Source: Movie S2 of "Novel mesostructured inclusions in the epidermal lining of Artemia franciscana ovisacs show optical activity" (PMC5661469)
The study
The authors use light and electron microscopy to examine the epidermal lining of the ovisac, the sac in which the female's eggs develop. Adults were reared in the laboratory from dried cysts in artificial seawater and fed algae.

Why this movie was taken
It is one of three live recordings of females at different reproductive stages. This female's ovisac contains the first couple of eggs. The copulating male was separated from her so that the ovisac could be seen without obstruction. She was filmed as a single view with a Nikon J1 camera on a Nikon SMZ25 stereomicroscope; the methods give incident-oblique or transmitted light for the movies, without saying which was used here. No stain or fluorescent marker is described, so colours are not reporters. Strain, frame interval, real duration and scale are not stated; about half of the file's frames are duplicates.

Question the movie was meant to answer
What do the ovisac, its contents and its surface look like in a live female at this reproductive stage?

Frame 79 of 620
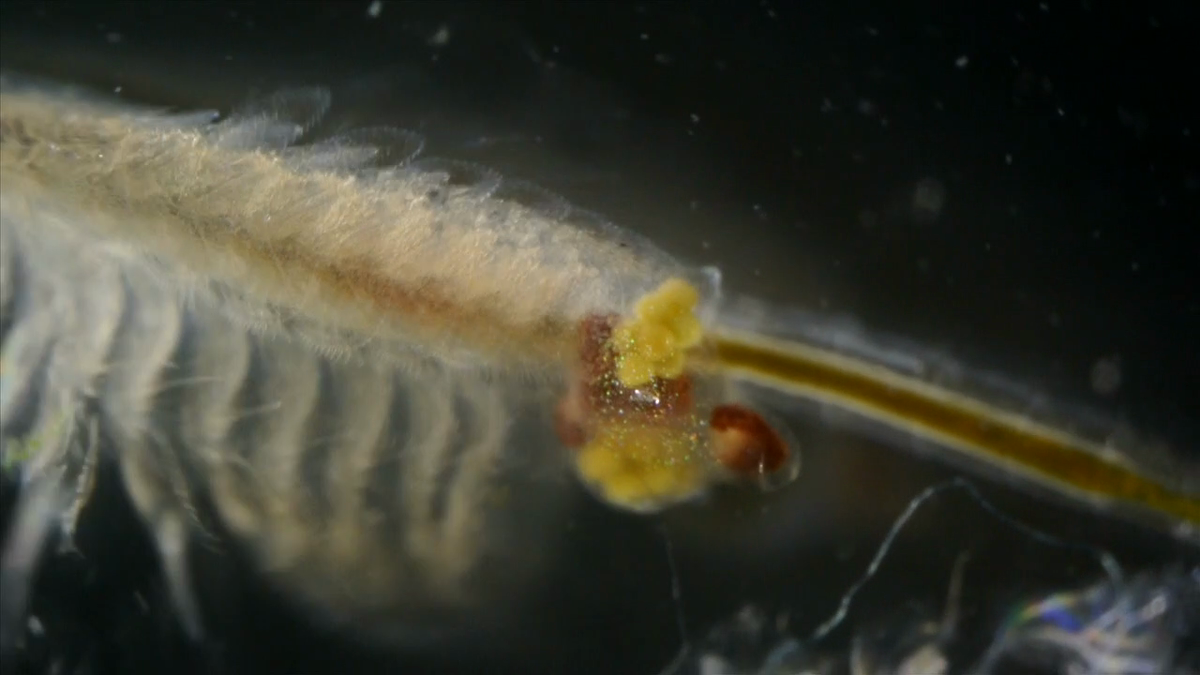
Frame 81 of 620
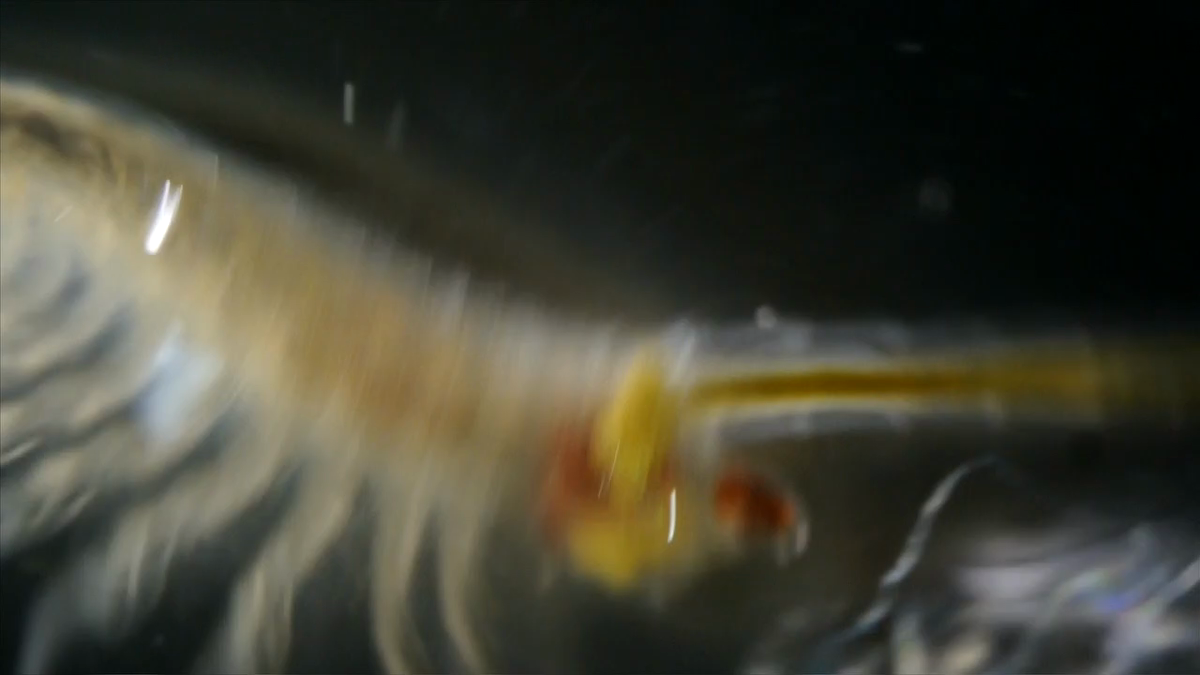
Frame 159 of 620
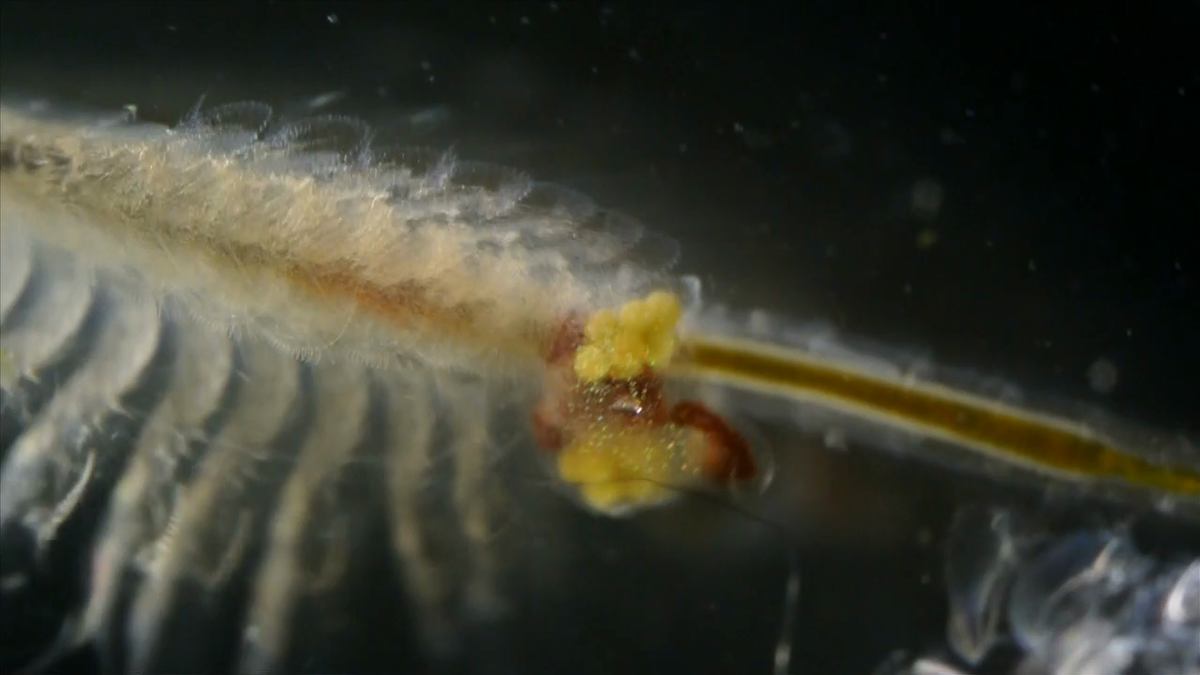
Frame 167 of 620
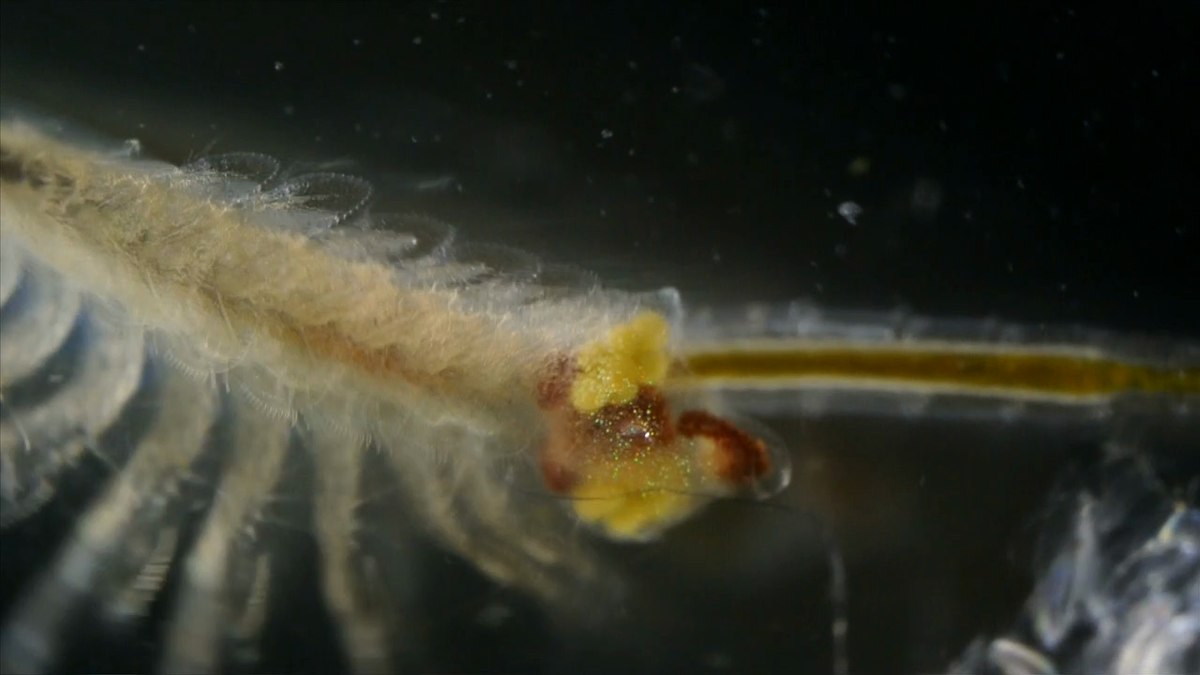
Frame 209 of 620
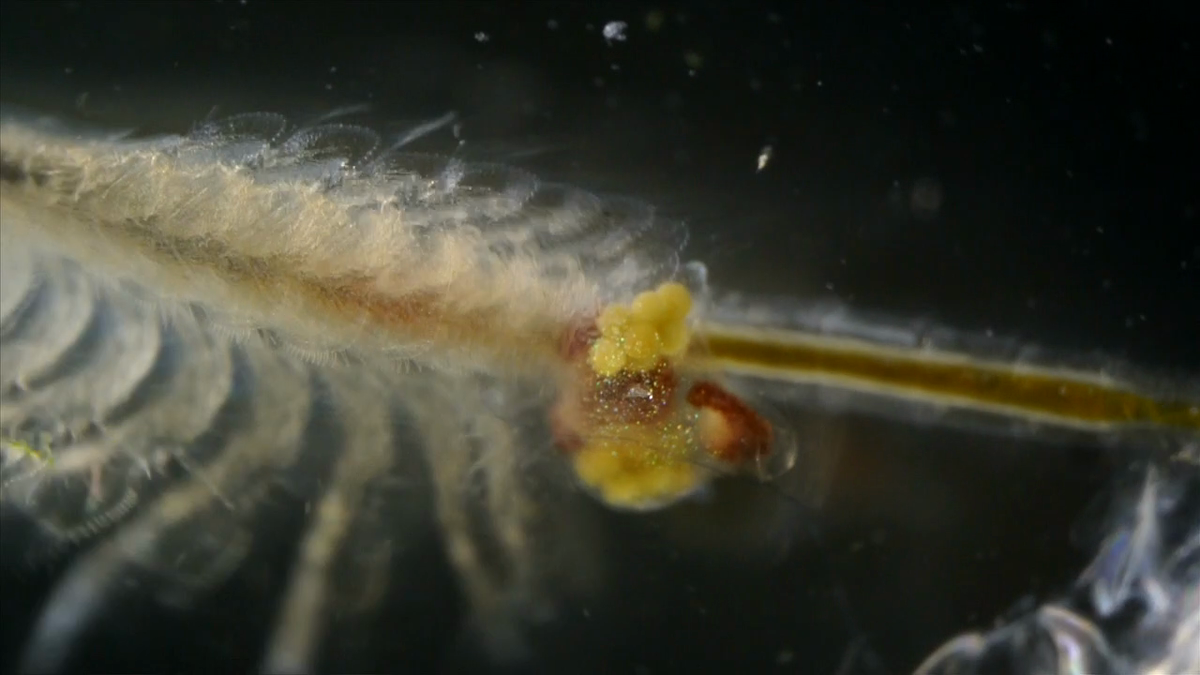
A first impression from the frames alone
All four body jerks fall during or just after a lengthening of the tailward gland lobe. Seen, using the intervals in the notes: the lobe is long at 63-71, 147-169, 279-291 and 317-327, and the jerks come at 81, 153, 293 and 329. Each of the first four lengthenings therefore has a jerk during it or within about ten frames of its end, and no jerk occurs elsewhere, although the lobe is long for only a minority of this period. The lobe is compact at 297 after the third jerk and becomes compact by about 341 after the fourth. The later lengthenings (371 onward) have no jerk, so the link is not obligatory. Inference: pouch and trunk muscles may share a bout of motor drive, a stretched pouch may help trigger trunk flexion, or trunk tension building before a jerk may draw the lobe out. Four events are few, and coincidence is possible.

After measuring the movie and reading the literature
Brine shrimp jerks follow egg-pouch gland stretching
In one filmed brine shrimp, each of four sudden body jerks came shortly after a red-brown gland in the egg pouch began to stretch out, but with four events in one animal, and half of the eight stretches having no jerk, no link between the two is shown.

What would show a link, many jerks in several females at constant zoom and recordings from muscle or nerve, is not available. What follows is four events in one animal.

The ovisac of a female brine shrimp holds her eggs and shell glands (established knowledge). In this recording a red-brown lobe at its tailward end, probably shell gland, repeatedly lengthens and shortens, and four times the female jerks her trunk and tail. The first reader noticed that all four jerks come during or just after a lengthening.

The jerks are certain: frame differences spike at 81, 153, 293 and 329 and nowhere else. The lengthenings are real too. From a baseline near 95-105 pixels the lobe reached 116, 155, 135 and 136 before the four jerks. This is not roll or zoom, because the spacing of the egg masses varied only about 2% and did not follow lobe length, nor blur, which shortens the measured lobe. In the second and fourth bouts the headward end reaches toward the central gland, so "lengthening" is partly redistribution of coloured tissue.

The timing claim is only partly right. At the main setting 4 of 4 jerks follow a bout onset by 8-18 frames, but 4 of 8 bouts have no jerk, including one at 179-185 within the reader's interval. Across 18 threshold and baseline settings, all four jerks are caught in 8 and three of four in 10; circular-shift chance ranges from 0.012 to 0.152. Random placement gave about 0.005-0.04. All of this is post hoc. There is no common phase: the lobe was compact before the first jerk, near peak at the second, and shortening at the third and fourth.

Tail posture is inconsistent: raised before jerks 2 and 3, not clearly before 1 and 4. Focus was falling before jerk 4, so drift or handling could have preceded it.

The other two movies cannot test the link: no red-brown lobe is visible, S1 is a turning female and S3 shows no jerk. The paper uses the movies for glittering flakes; no passage found mentions ovisac motion or jerks, nor do Figs 1-3 and S1. The nearest opened paper describes contraction of the fly ovary and oviduct; what would be new is only the timing in this one Artemia.

Conclusion: two mostly separate activities with a suggestive, threshold-dependent association. Cause and mechanism are untested; a shared drive or stretch feedback remains possible at about one in five.

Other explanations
1. Shared motor drive to ovisac and trunk, or pouch stretch helping trigger flexion (about 20-25%). For: order is lobe first in 4 of 4; most shuffles p below 0.05. Against: 4 of 8 bouts have no jerk; the lobe is already compact at jerk 1; no muscle or nerve record.

2. Trunk tension or posture passively draws out the lobe (about 10%). For: tail rises from -2 to -10 deg before jerk 2 and from +2 to -4 deg before jerk 3, and the egg-cluster axis rotates about 9-12 deg (2 of 4 jerks). Against: not so for the other 2; overall r = -0.18.

3. Roll, focus or zoom artefact (about 5% for the early bouts). For: focus falls from about frame 319 before jerk 4; a late bout overlaps the zoom. Against: egg-cluster spacing steady, r = 0.00; blur shortens the lobe; the change is plain by eye in sharp frames.

4. Jerks provoked from outside (debris, refocusing, recent separation from the male). Debris lies near the female, and focus changes before jerk 4; no stimulus is visible before the other 3. Compatible with the best explanation, not excluded.

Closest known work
Nearest opened: PMC1526757 (opened in part; abstract): Drosophila ovary and oviduct have striated muscle and contract, with modulation by octopamine. Same: reproductive-tract contraction in an arthropod. Differs: insect; the parts seen do not relate contraction to trunk jerks. Left as new: only the timing of 4 jerks after gland-lobe lengthening in 1 Artemia, unproven.

PMC5661469 (source; opened in part): same movie, no statement on movement found. PMC3108945 (opened in part): Artemia shell glands are clusters of gland cells; no motility in the passages read. PMC6863954 (abstract only): cricket singing and ventilation motor patterns are coupled but can run independently; a general precedent. PMC10068603 (abstract only): krill escape flexion, not tied to reproduction. Eight searches found no report of Artemia ovisac contraction timed to jerks; older anatomy papers (e.g. Criel 1980) were not checked.

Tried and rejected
Against the link: half the bouts lack a jerk (4 of 8); 10 of 18 threshold settings catch only 3 of 4 jerks; circular p reaches 0.152; the lobe is below its local median just before jerk 1 (0.90) and falling before 3 of 4 jerks; focus is already falling before jerk 4.

Against the separate-activities reading: most shuffles give p below 0.05.

Rejected as causes of the early lengthenings: zoom, roll and defocus. Tail posture: weak (r = -0.18). Gut width as scale was dropped as unstable. A first hue-based mask was replaced because it fragmented and could join the neighbouring gland. Lobe lengths after about frame 585 and the peak near 487 were not relied on. S1 and S3 as controls: no lobe to score.

